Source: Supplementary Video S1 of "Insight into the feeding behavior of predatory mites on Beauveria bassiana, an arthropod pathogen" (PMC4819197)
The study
The authors place the predatory mite Neoseiulus barkeri with conidia (spores) of Beauveria bassiana, a fungus that infects arthropods and is used against pests, and test how the mite and the conidia interact, using light microscopy, PCR for fungal DNA and electron microscopy.

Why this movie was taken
It is the direct light-microscope observation of a mite after B. bassiana (strain SZ-26) treatment. In the described set-up, newly emerged adult females are put on a bean leaf disc sprayed with a conidial suspension (1 × 10^8 conidia per mL in 0.05% Tween-80), in a small plexiglass chamber. The paper does not say whether this close-up was filmed in that chamber. Single panel, apparently transmitted light; no fluorescent marker or stain is mentioned. The view appears to be through the mite's translucent body. No labels, clock or scale bar are visible in the frames supplied; magnification, frame interval and time since treatment are not given. No untreated mite is shown alongside.

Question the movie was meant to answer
What, if anything, can be seen moving inside a mite exposed to conidia, where, and in what way?

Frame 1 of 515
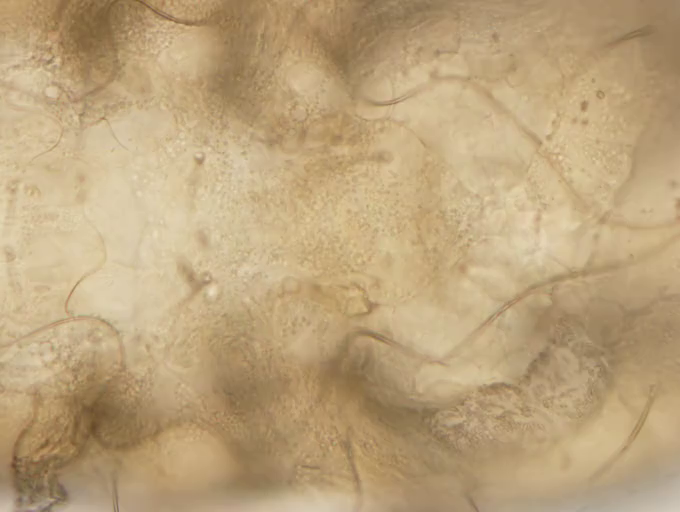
The predatory mite *Neoseiulus barkeri* carries a branched midgut inside an open, haemolymph-filled body cavity. In phytoseiid mites generally, a muscular pharynx sucks in liquefied prey, midgut cells and paired blind sacs (caeca) digest it, and muscle contractions push the contents back and forth and toward the hindgut. Malpighian tubules deliver nitrogenous waste, mainly guanine, as refractile granules. *Beauveria bassiana* usually infects arthropods from outside: conidia stick, germinate and bore through the cuticle. The experiment asks whether conidia also turn up inside the mite, and whether anything there moves with gut contractions, with haemolymph or otherwise.

At this moment the translucent body looks intact, with hair-like setae, paired darker areas that are probably leg bases, and finely granular tissue across the middle. Near one flank, a lobed, sharply bounded mass is densely packed with fine particles. Its confinement suggests contents held in a gut sac or excretory tubule rather than spread through the haemolymph. The particles could be conidia (typically 2–3 µm and roundish), food residue or guanine; without a stain, a scale or an untreated mite, appearance cannot decide. I see no clear hyphae; the long curved lines fit setae or cuticle folds. One frame cannot show motion, so this packed mass is the place to watch.

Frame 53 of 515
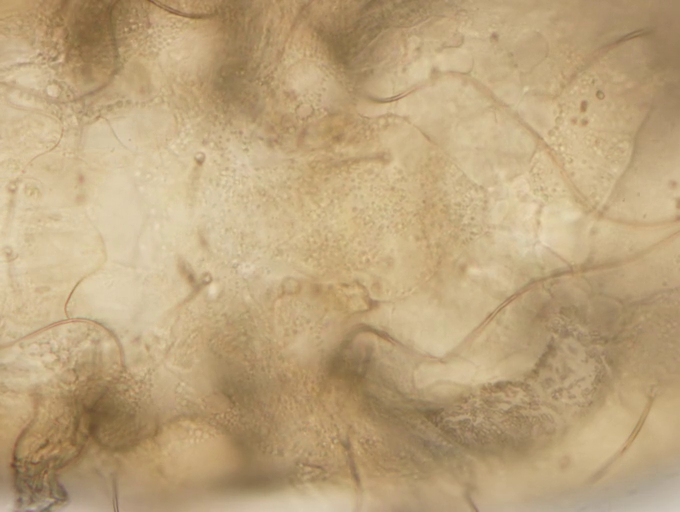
The packed mass stays in its compartment along the flank, with no sign that its particles are escaping into the haemolymph. Its outline hardly shifts, while its interior changes gradually from pale, lobed clumps to darker grains gathered along the rim and around clearer patches. Slow churning of the contents by muscle in the wall could do this, but the plane of focus is also drifting: setal sockets and thin, rounded tissue outlines elsewhere in the body sharpen over the same interval. A different optical slice through a stationary mass is therefore at least as likely, and I cannot claim peristalsis or transport yet.

The setae and leg bases keep their positions, so the mite is not visibly walking or struggling. Any later displacement of the mass against these landmarks would point to movement within the body. The grains still cannot be identified as conidia, food or guanine.

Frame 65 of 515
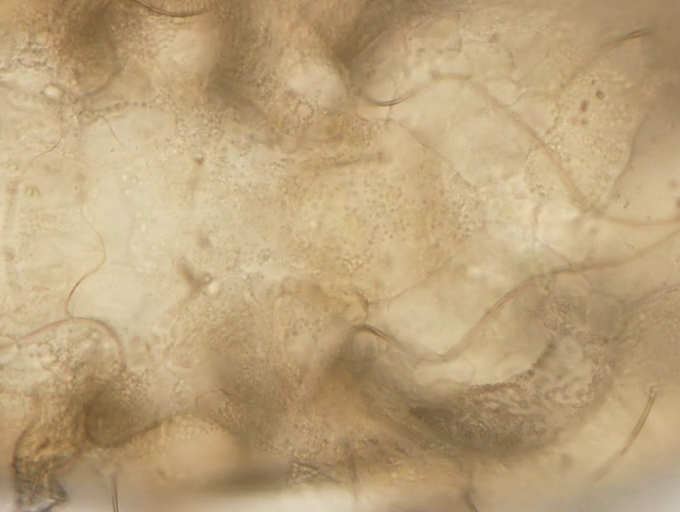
The mite's flank sac lurches toward the leg bases at the end of this interval, probably because muscle in its wall, or muscle attached to it, suddenly shortens. Its packed grains and beaded inner rim first creep slightly away from the leg bases. At about frame 63 they jump the other way together within two frames, by roughly a tenth of the crescent's length. The neighbouring ridge, setae and vesicles barely move, so neither whole-body movement nor a focus step explains the jump. The end nearer the leg bases turns from separate grains into a darker, smoother smear, so the sac may also have shifted in depth. Fine oblique strands beside it are probably muscle fibres, though I cannot see which ones shorten.

In the central tissue, bright droplets beside the curved seta slide toward it together, as inclusions carried by moving tissue would. Small round granules elsewhere in that tissue become distinct without streaming, which fits a changing focal level. They could be lipid droplets or digestive vacuoles; conidia are not excluded. Nothing leaks from the sac into the haemolymph.

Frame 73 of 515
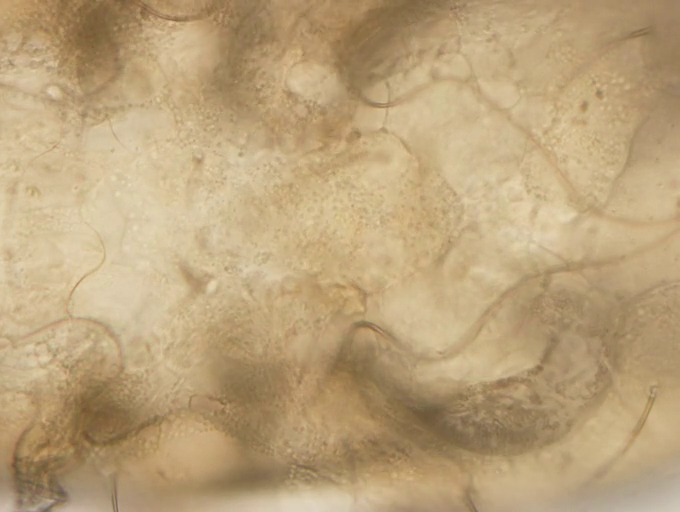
The flank sac holds its new position for a few frames after the lurch, then slides back away from the leg bases, as tissue would when a short muscle contraction is released. The grains and the inner rim return together, late in the interval, while the ridge beside them hardly moves. Its smooth, dark end resolves into grains and folds again, and the outer boundary becomes crisper. Part of that is a changing focal level, but the shared displacement is not.

The central tissue shows a definite edge: a thin, curved margin sharpens on the side facing the clear spaces, while granules inside it soften. A granule-filled midgut sac would have such a wall, but a cuticular plate edge seen through the body is also possible, since a fine strand meets the margin beside a small dark spot. That spot emerges where it stands, so I would not call it a moving conidium. Beside the curved seta the bright droplets slide a little farther toward it, still as a group. I see no spill into the haemolymph.

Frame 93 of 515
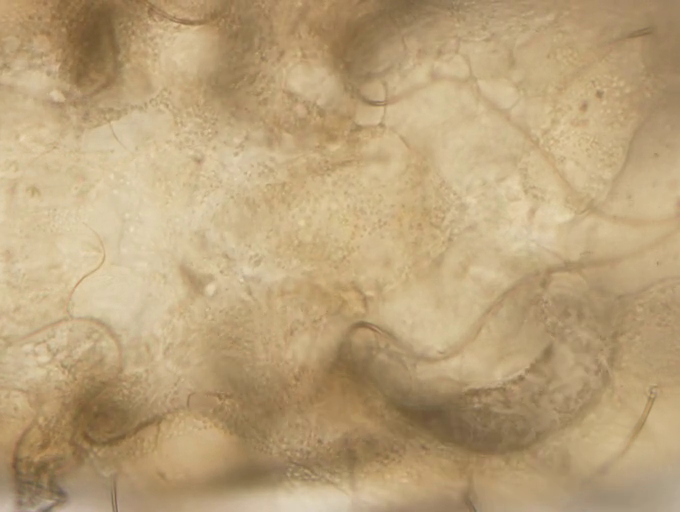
The flank sac repeats its lurch twice, so a muscle is probably twitching rhythmically in its wall or on its attachments. At frames 77–79 and again at 91–93, grains and inner rim jump together toward the leg bases; between the two they slide back over about ten frames. With the earlier lurch this makes three, each about 14 frames after the last. The curved ridge, setae and vesicles nearby stay almost fixed, which argues against focus or whole-body movement. A jerk that shifts the whole packed mass and then lets it recoil would rock the contents back and forth rather than carry them one way.

During each jump the folds blur and the leg-base end darkens, probably because the sac also moves in depth. The central tissue's sharp margin and its adjoining dark spot fade in place, so focus is still drifting there, and the droplets beside the curved seta creep only slightly closer to it. The sac's outline holds and no particles spill. Whether the grains are conidia, food or guanine remains open.

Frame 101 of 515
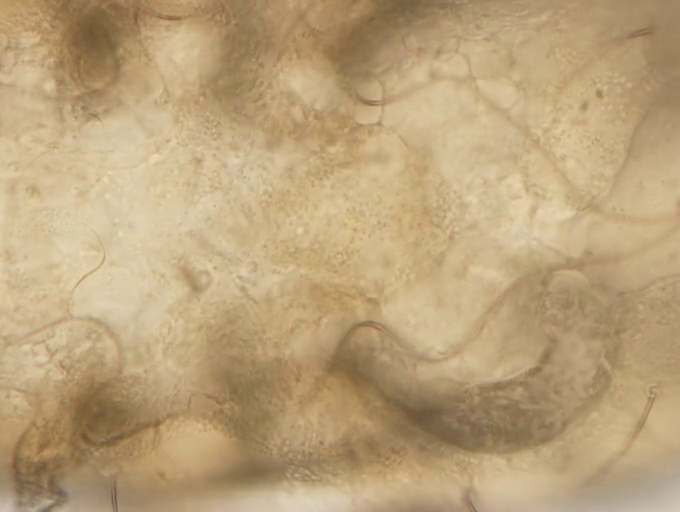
The flank sac recoils from its third lurch: the packed grains and inner rim slide smoothly back away from the leg bases and end beyond where they started, and no new jump follows. The neighbouring ridge stays put, so tissue tension pulling the sac back after a muscle twitch fits better than focus drift. The wall keeps its overall shape and no constriction forms, so the mass is displaced more than it is kneaded. Within it, the speckled interior draws out into pale streaks and the beads along the inner rim become less distinct, changes to which a new focal level probably contributes.

In the central tissue the bright droplets move another step toward the curved seta as a group, although the seta itself stays fixed. Something is therefore also pulling or releasing that tissue, perhaps the same bout of muscle activity, but the shared timing is only suggestive. No grains visibly leave the sac, and their identity remains open.

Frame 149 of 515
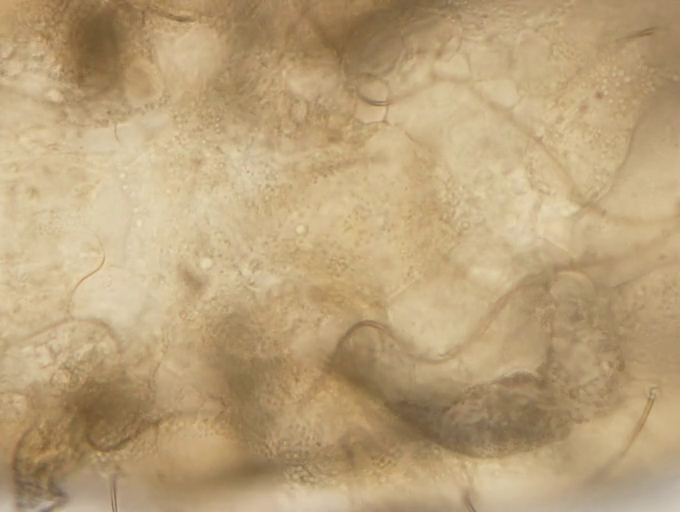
A wave of wall deformation now runs along the flank sac, away from the leg bases. The outer wall bulges at the leg-base end at about frame 118, and the bulge passes along the outer rim to the far end by about 148, with a flattened, indented stretch just ahead of it. The ridge and seta beside the sac stay in place. A wave crossing the crescent in about 30 frames fits peristalsis by muscle in the wall of a gut sac or tubule. The packed grains shift slightly the same way. As the bulge reaches the far end, a narrow waist forms, leaving a dark, dense lobe nearer the leg bases and a paler, granular lobe beyond. I cannot follow grains through the waist.

In the central tissue, bright droplets move away from the curved seta and deeper into the tissue together, so muscle is probably tugging there too. They share one direction, as inclusions in a lobe would, and do not stream like particles in haemolymph. I see no spill from the sac, and its grains still cannot be identified as conidia.

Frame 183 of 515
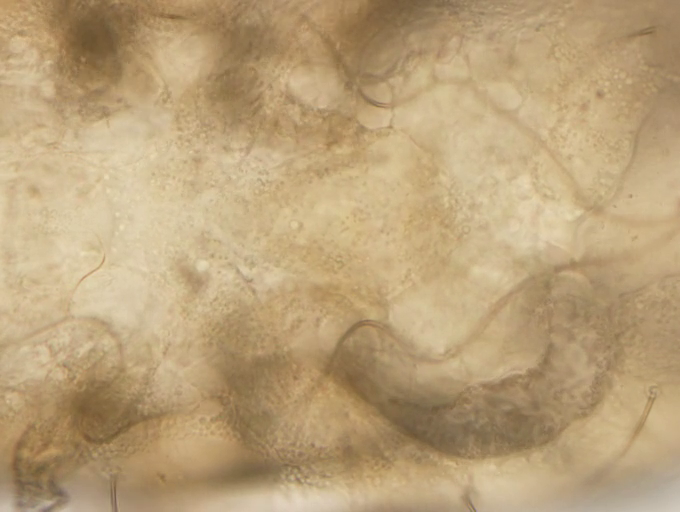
The flank sac squeezes hard and then relaxes. Its waist first deepens, the wall beside it puckers into scalloped bulges, and the contents on the leg-base side bunch into dark clumps. The waist then fills out, leaving an almost continuous crescent with paler, more evenly spread contents. The constriction deepens and eases at nearly the same place, so this phase is a standing squeeze that follows the travelling bulge. The grains slide back toward the leg bases as it lets go, undoing much of their earlier shift. Local contraction of gut-wall muscle could do this, while the neighbouring ridge and seta stay put.

As the waist fills, the bright droplets of the central tissue shift quickly toward the curved seta together. The timing suggests a release of tension shared by the two regions, though a separate muscle could be responsible. Dark grains in the paler lobe cluster along its outer edge during the squeeze and loosen afterwards, probably moving with the wall and surrounding paste. I cannot follow any through the waist. I see no spill into the haemolymph, and muscle activity does not reveal whether the grains are conidia.

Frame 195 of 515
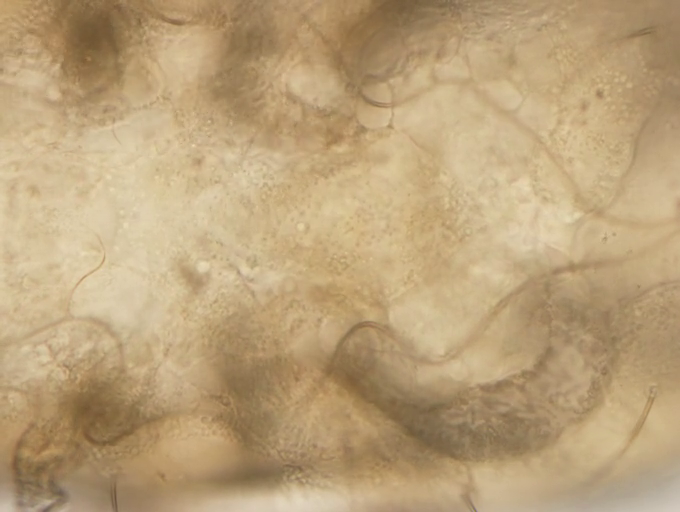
The flank sac is resting between squeezes: it keeps its relaxed crescent, with no new waist, so contraction appears intermittent. The pale folds inside it and the small round grains along its outer edge become crisper, as do droplets in the granular lobe on the opposite side of the body, so changing focus probably accounts for most of this.

In the clear space between the sac and that lobe, a small dark speck drifts slowly toward the sac and can be followed through most of the interval. A second speck becomes visible beside it, and the two then travel as a close pair whose outline changes from frame to frame, as tumbling particles would. Slow flow in fluid, inside the mite or outside its cuticle, probably carries them. Their identity is unknown; a doublet of conidia is only one possibility.

The central droplets stay near the curved seta for nearly the whole interval and only at its end begin to slip back into the tissue together, which looks like the start of another muscle pull. I see no grains leaving the sac.

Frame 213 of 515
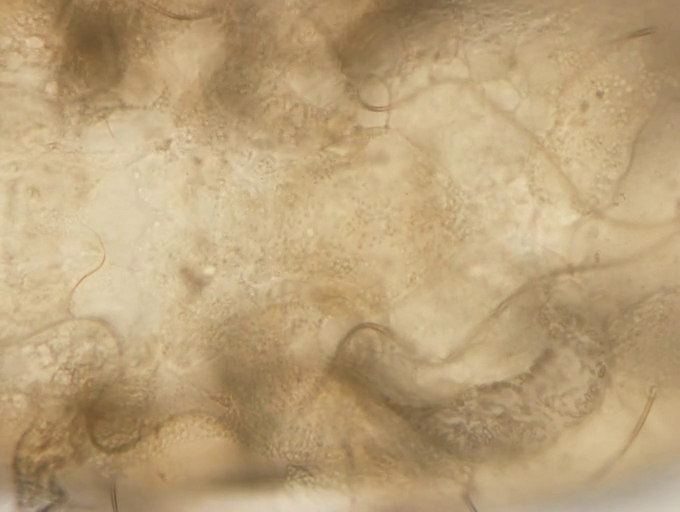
The mite's central tissue is now shifting beneath the cuticle, probably because muscle in or around the midgut is pulling on it. Several bright droplets move together, away from the curved seta and farther into the granular tissue, and a faint margin beside them moves with them as the clear gap widens. The seta and a small dark spot nearby barely move, so neither whole-body movement nor focus drift alone explains the shift. The shared direction fits inclusions carried with gut or fat-body-like tissue better than independently moving conidia, although flow of surrounding fluid could contribute. A small dark cluster appears late at the gap's margin, but I cannot trace where it came from.

The flank sac stays relaxed; its folds sharpen without a new waist, so focus probably explains that change. The pair of specks in the clear space beyond it keeps drifting slowly toward the sac, turning as it goes, and a third speck comes close near the end, making a small cluster at the edge of a seta-like line. This steady, directed path looks like slow flow with some jitter. Whether the fluid lies inside the mite, and what the specks are, remain uncertain.

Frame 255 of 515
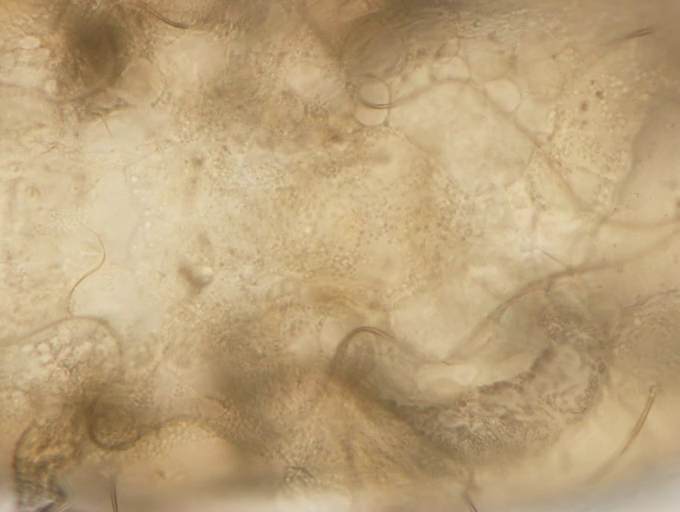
The central tissue now recoils: the bright droplets that had been pulled deeper into it slip back toward the curved seta, mostly in the first half of this interval. They keep their spacing as they move, while the seta and the dark spot stay put. They regain only about half the distance they had travelled, then settle slightly deeper again, so the tissue comes to rest in a new position and is probably still under some tension. An outward pull followed by a shared return fits tissue stretched by gut or body muscle and then released, and argues against steady haemolymph flow or independently moving conidia. The thin margin beyond the droplets moves with them, suggesting they lie inside a gut or fat-body-like lobe.

The flank sac keeps its relaxed crescent with no new waist, so the two regions need not contract together. The rounded clear vesicles near the opposite leg bases sharpen in place, a focus effect. The small speck cluster beyond the sac stops drifting, jitters beside a seta-like line for about half the interval and then fades from view, so its earlier flow was temporary. The dark cluster I noted at the gap's margin is gone, without a path I can follow.

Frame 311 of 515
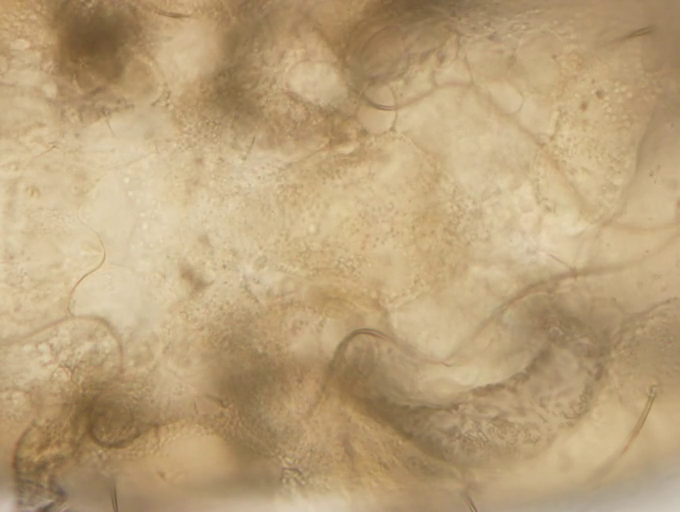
The mite's central tissue gives another, smaller tug and release while the flank sac stays relaxed. About midway, a few bright droplets at the tissue's edge are slightly deeper in the tissue, then they return toward the curved seta and stay there. The dark spot barely moves, so weak muscle pulling is more likely than whole-body movement. The upper droplets end a little nearer the seta than before, whereas a lower one nearly regains its place, which may mean the lobe stretches unevenly. That is only tentative, because droplets can also enter and leave focus.

Near the opposite leg bases, a clear, rounded space gains a sharp rim within dark granular tissue, without moving or swelling, so focus explains it better than a new vacuole. A short dark rod also appears in place beside the central tissue; it is probably a seta or fibre, and nothing shows it growing as a fungal germ tube would.

The sac forms no new waist and no grains visibly leave it. Specks beyond it still change position, without a traceable path or established identity.

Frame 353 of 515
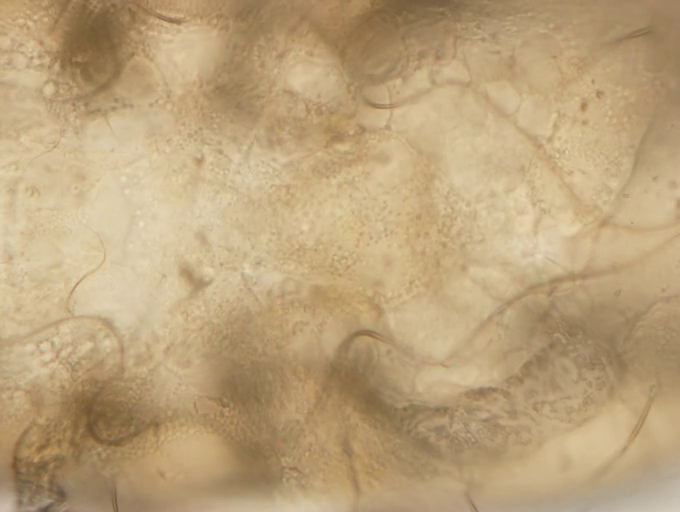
The flank sac rests for most of this interval, then its far end begins to bulge. From about frame 343 the outer wall of the lobe farther from the leg bases swells outward and peaks at the end of the interval, and a shallow dip separates it from the rest of the crescent. The neighbouring seta stays exactly in place, so this is local. The outward shift of the wall fits the start of another contraction wave, with contents pressed into the far lobe. Focus is changing too, as the blurring rim of the clear space near the opposite leg bases shows, so the sharper folds and grains along the outer edge are weaker evidence than the moving wall.

The central tissue is nearly still: the bright droplets beside the curved seta shift only minutely and keep their spacing. The two regions are therefore not obliged to move together. No grains visibly leave the sac. The specks beyond it change position without a path I can follow, and nothing here identifies them or the grains as conidia.

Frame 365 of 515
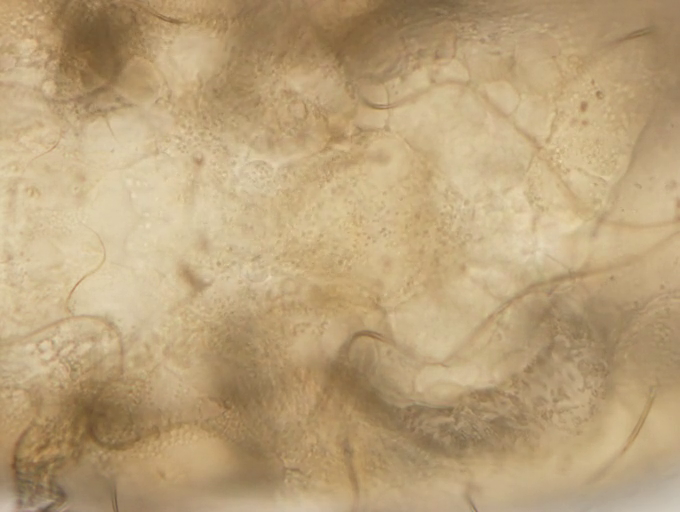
The squeeze starting in the mite's flank sac develops into a wave. The bulge in its outer wall leaves the far end and moves around the bend toward the middle of the crescent, travelling toward the leg bases. Grains nearer the leg bases back up slightly toward the far end as it approaches. The seta beside the sac does not move and the ridge shifts only slightly, so a change of focus cannot explain a bulge that travels along the wall. Peristaltic contraction of wall muscle fits well, although no deep waist forms and the contents stay one crescent.

The central tissue moves too. The bright droplets beside the curved seta edge toward it, then are pulled back into the tissue in the last few frames while the seta stays fixed, so another tug accompanies the wave.

Focus is also changing: a rounded, finely granular body sharpens where it stands in the central tissue. It is several times wider than the sac's grains, so it looks more like a whole cell or large vacuole than a single conidium. No grains visibly leave the sac.

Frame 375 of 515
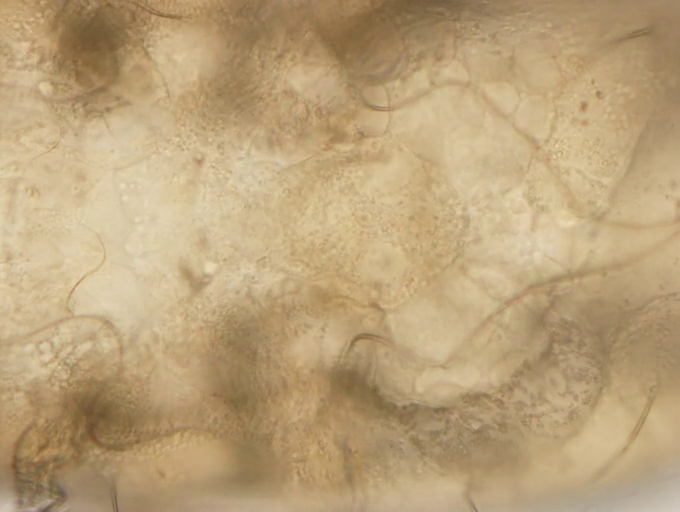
The contraction wave in the flank sac now completes its passage to the leg-base end. The outer bulge moves on past the middle of the crescent and fades near the leg bases, and the packed grains slide toward the leg bases along most of the sac. This is the order expected of a peristaltic wave that pushes material ahead of it, but no deep waist forms and I cannot say how much of the shift will last. The wall at the far end draws in again, leaving a crisp, rounded border and distinct short dark grains. A focal change adds to that sharpness and accounts for most of the small shift of the nearby ridge.

The central droplets relax back toward the curved seta, ending the tug that accompanied the wave. Deeper in that tissue a compact, rounded lobe gains a margin beaded with small droplets, and a pale disc with a darker centre emerges in place inside it. The disc could be a vacuole around an inclusion, or a nucleus with its nucleolus in a large midgut cell or perhaps a developing egg cell, so calling this tissue gut or fat body is still provisional. No grains visibly leave the sac, and sharper grains are not proof of conidia.

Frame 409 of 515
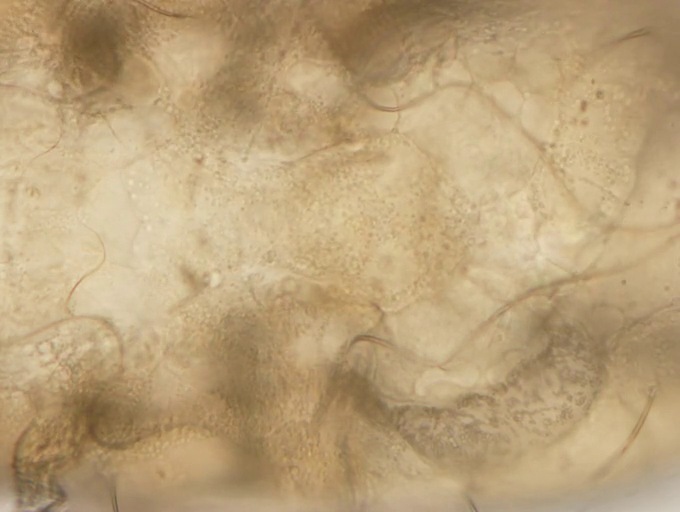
The flank sac rests: its inner rim stays a continuous crescent, no waist forms and no bulge travels along its wall. Within the lobe farther from the leg bases, short, dark, streaky grains give way about midway to rounded, ring-like bodies along the outer wall, with pale folds between them. They emerge without visibly travelling, so this is probably a new focal level. They could be grains seen end-on, droplets in the contents or vacuoles in the wall cells; round outlines alone would not make them conidia.

The central tissue is pulled again while the sac rests. The bright droplets beside the curved seta first move slightly toward it, then are drawn deeper into the tissue together by about the middle of the interval, and stay there to its end. The seta holds still, as does the pale disc farther inside, so the pull stretches one part of the tissue and then is sustained.

Beside the sac, one speck can apparently be followed for most of the interval. It hovers near the same place, shifting slightly back and forth, which fits jitter in still fluid, perhaps Brownian. Whether that fluid lies inside the mite is still unclear.

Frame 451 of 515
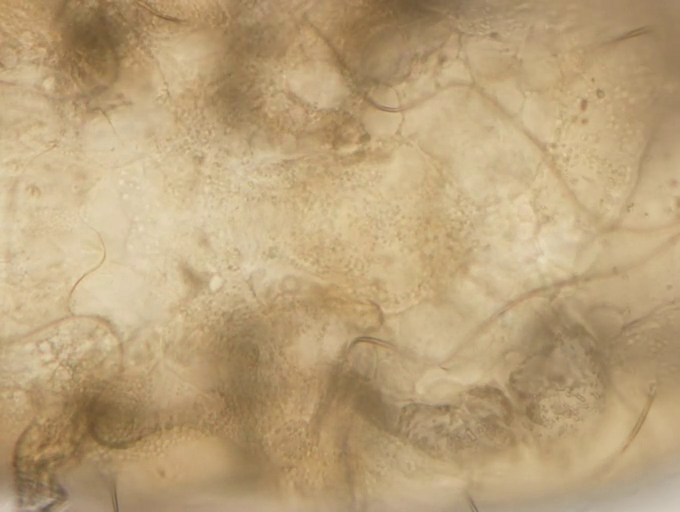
The flank sac makes its strongest squeeze so far, after resting through roughly the first half of the interval. Its far lobe bulges outward from about frame 433, and the bulge starts along the outer wall toward the leg bases. Behind the inner rim a notch deepens to the outer wall, leaving two rounded, packed lobes with a clear gap between them. The ridge and seta beside it hold still. While the notch forms, grains on both sides slide toward it: those nearer the leg bases back up, and those in the far lobe advance. The sac wall therefore probably shortens lengthwise while ring muscle pinches it, as happens in a peristaltic wave. Whether the lumen has fully closed is unclear.

The far lobe swells inward as it rounds up, and its grains appear as short, curved rods gathered toward the outer side. Single round conidia fit that shape poorly, but clumps or tilted views prevent exclusion. No grains visibly spill.

Before the squeeze, the central tissue lets go: the droplets recoil toward the curved seta early in the interval, then creep back deeper as the sac contracts. Whether one muscle system links the two is unknown.

